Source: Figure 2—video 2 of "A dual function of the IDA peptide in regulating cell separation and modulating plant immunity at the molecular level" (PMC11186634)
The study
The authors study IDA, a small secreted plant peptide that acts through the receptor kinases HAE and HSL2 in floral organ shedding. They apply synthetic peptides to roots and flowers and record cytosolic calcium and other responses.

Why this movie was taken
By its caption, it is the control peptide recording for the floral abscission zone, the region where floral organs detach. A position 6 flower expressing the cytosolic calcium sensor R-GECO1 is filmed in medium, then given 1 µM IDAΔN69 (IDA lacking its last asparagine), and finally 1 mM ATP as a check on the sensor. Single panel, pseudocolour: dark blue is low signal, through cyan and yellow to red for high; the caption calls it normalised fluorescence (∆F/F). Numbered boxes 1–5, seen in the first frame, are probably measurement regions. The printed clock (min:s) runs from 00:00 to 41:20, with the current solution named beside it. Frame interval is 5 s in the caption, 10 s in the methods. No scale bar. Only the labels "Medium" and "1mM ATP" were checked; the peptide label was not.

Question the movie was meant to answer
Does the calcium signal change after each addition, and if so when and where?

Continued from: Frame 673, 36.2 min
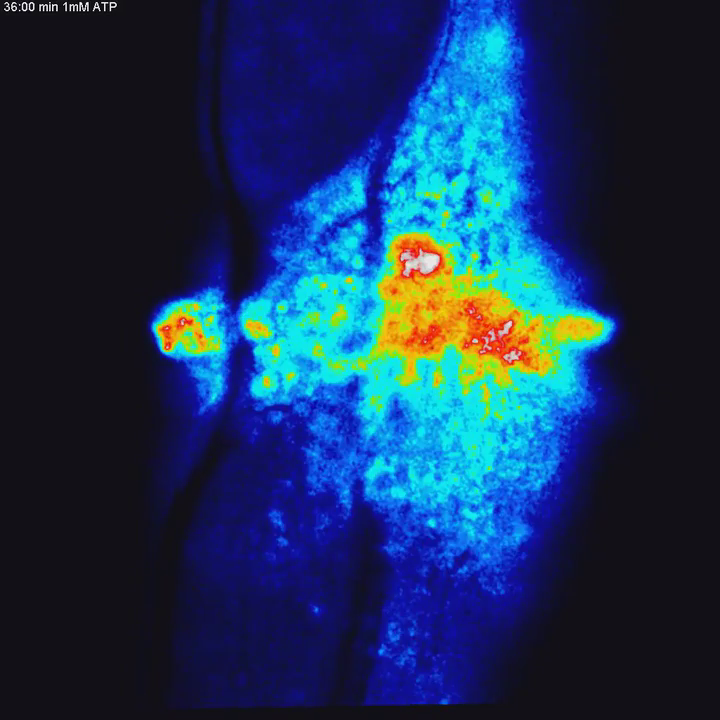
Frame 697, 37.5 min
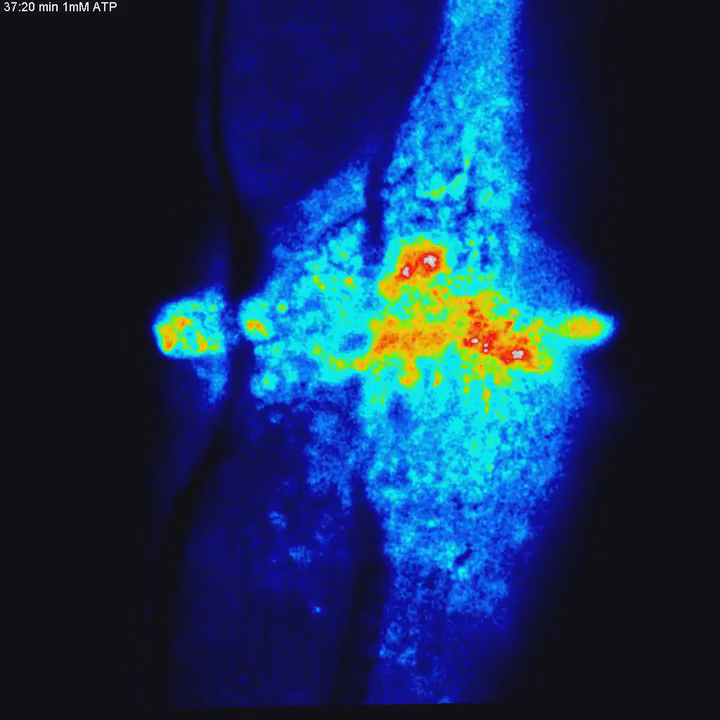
The abscission zone is clearing its calcium slowly while the last of the ATP-triggered rise moves out through the receptacle and upper organ. Between 36:00 and 37:20, R-GECO1 in the upper organ base falls from one off-scale area to two small points, and weaker tissue opens between it and the band. The band itself shrinks to a narrower, patchier strip. This gradual fall suggests that ATP-driven entry continues but no longer keeps pace with the calcium pumps.

In the receptacle, the leading edge moves farther from the band. Cells beside the dark groove brighten around 36:40 and are fading by 37:20, as expected if each group rises briefly when the wave arrives. Across the groove, tissue at this level stays low apart from a few small patches that brighten weakly around 36:50–37:20. The signal may travel best through continuous living tissue, although lower sensor level or poorer responsiveness there could explain it too.

The upper organ's crest reaches the limit of view and cells behind it dim, except for a short row nearer the base that holds its level and so stands out more, perhaps along a vein or a cell file that clears calcium slowly.

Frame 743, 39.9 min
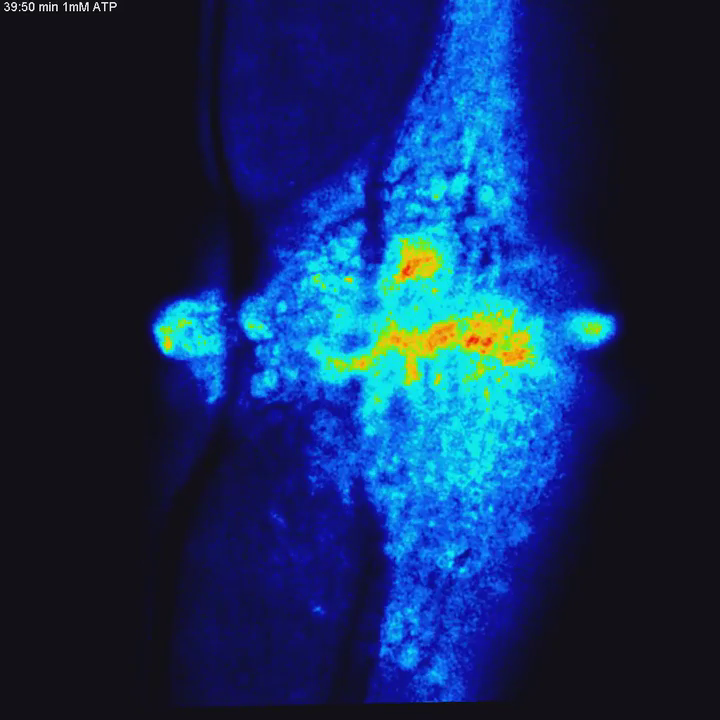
The abscission zone keeps clearing calcium while the last of the ATP-triggered rise travels down the stalk side of the receptacle. In the upper organ base and the band, R-GECO1 falls back within the display scale by 38:40. The band then thins to a narrow line across the organ bases, and the flank stump dims and separates from it. Calcium pumps are probably outpacing ATP-driven entry. The line partly resembles the resting pattern, so more sensor or thicker tissue may explain some of its brightness.

Farther down, cells along the groove brighten from about 38:00 and peak near 39:20, with the lowest tissue in view rising by 39:50. This late arrival fits a slow relay, though gradual ATP entry could still give the same order. The receptacle between stays moderately raised, perhaps because ATP is still present.

Across the groove, a few small patches present at 37:20 fade by 38:40, so that tissue may have responded weakly rather than not at all. ATP shows the cells and sensor work, but not that HAE and HSL2 do; only full-length IDA could test that.

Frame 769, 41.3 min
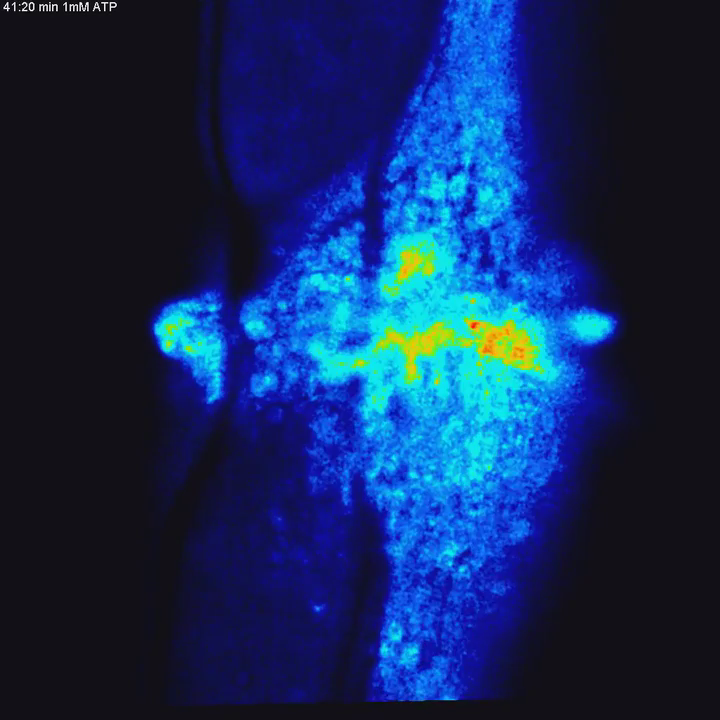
The abscission zone is still clearing calcium slowly almost 8 min after the ATP label appears, without visibly settling to a steady level by the end of the recording. R-GECO1 weakens along the middle of the band and in the upper organ base, and the flank stump and protrusion lose most of their remaining peaks. The outer end of the band recovers less evenly: its main peak fades by 40:50, but a small focus on its organ-facing edge persists and is strongest at 41:20. This could be a local secondary rise in a few cells while ATP remains, though a slight focus shift is possible.

At the far end of the response, the lowest stalk-side tissue in view keeps rising until about 41:00 and then levels off, so the slow front is only now completing its passage. The upper organ and receptacle fall only slightly; their lingering signal probably reflects weak ATP-driven influx balanced by pumping.

Overall, this flower showed no tissue-wide response in about 28 min of what reads as IDAΔN69, then a strong, spreading response to ATP. That supports an inactive truncated peptide, although HAE/HSL2 competence was not tested here.

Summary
Floral abscission-zone cells loosen their walls after IDA engages HAE/HSL2 and co-receptors, a pathway known from other work; this movie follows only cytosolic calcium. In medium (00:00 to about 05:00), R-GECO1 is strongest in a band across the organ bases, a patch above it and a flank protrusion. This stable pattern probably reflects sensor amount or tissue thickness as well as calcium. Through about 28 min in IDAΔN69 it only dims slowly, as bleaching would give, apart from isolated flashes in single cells or small groups: one in the receptacle at 05:40, one at the band's end from 25:40 to 27:10 that partly returns from 30:10, and a spot that fires repeatedly.

Around the switch to ATP, in nine unlabelled images between printed 33:20 and 33:30, calcium rises strongly, first at the outer flanks. It spreads along the band by 33:40, into the upper organ and receptacle by 35:00, and reaches the lowest stalk-side tissue in view by 39:50, where it still rises until about 41:00. Earlier sites recover as later ones rise, probably as pumps overtake influx. By 41:20 most peaks have subsided, but the outer band remains above rest.

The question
The movie answers the question clearly for ATP and for the lack of any tissue-wide response to IDAΔN69, but only partly for what that lack means. No spreading rise follows the peptide; the 05:40 flash lasted about 30 s and the 25:40 rise about 90 s, each confined to its site. ATP then triggers a response from the outer flanks (before the 33:30 label) through the band to neighbouring tissue (35:00), with incomplete recovery at 41:20.

Cells and sensor therefore work. In the study's companion movie of another flower, full-length peptide (labelled mIDA) is followed by a spreading rise about 4 min after its label first appears, peaking near 6 min, so 28 min here was probably long enough. An inactive truncated peptide is the simplest reading and fits its lack of detectable HAE binding in vitro (PMC4848090), but this flower was not itself given full-length IDA, so its receptor competence and peptide penetration remain untested.

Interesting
First, the ATP response travels outward over minutes while clearing behind. This could be relay between cells, through calcium-induced calcium release or ROS, or slow ATP entry. I am confident in the spread, less in relay. Test: apply ATP locally alongside a tracer dye, then block calcium channels or close plasmodesmata.

Second, the band's outer end is brighter at 41:20 than at rest, while the protrusion is dimmer than at the start. Higher sensor level alone cannot explain the former; sustained influx or slower clearance might. Confidence is moderate, because tissue movement may contribute. Test: use a ratiometric sensor, wash ATP out, and compare p2k1 and calcium-pump mutants.

Third, a tiny spot below the band fires at irregular intervals, at 02:40 before peptide and then at 06:30, 09:00, 11:10, 13:10, 20:30, 23:10, 25:30 and 31:10, mostly for 30–60 s, without recruiting neighbours. It is probably one or a few spontaneously active cells, showing that calcium signals can stay confined. Confidence is moderate, because the cells themselves are not resolved. Test: faster confocal stacks with a calcium-insensitive reference protein.

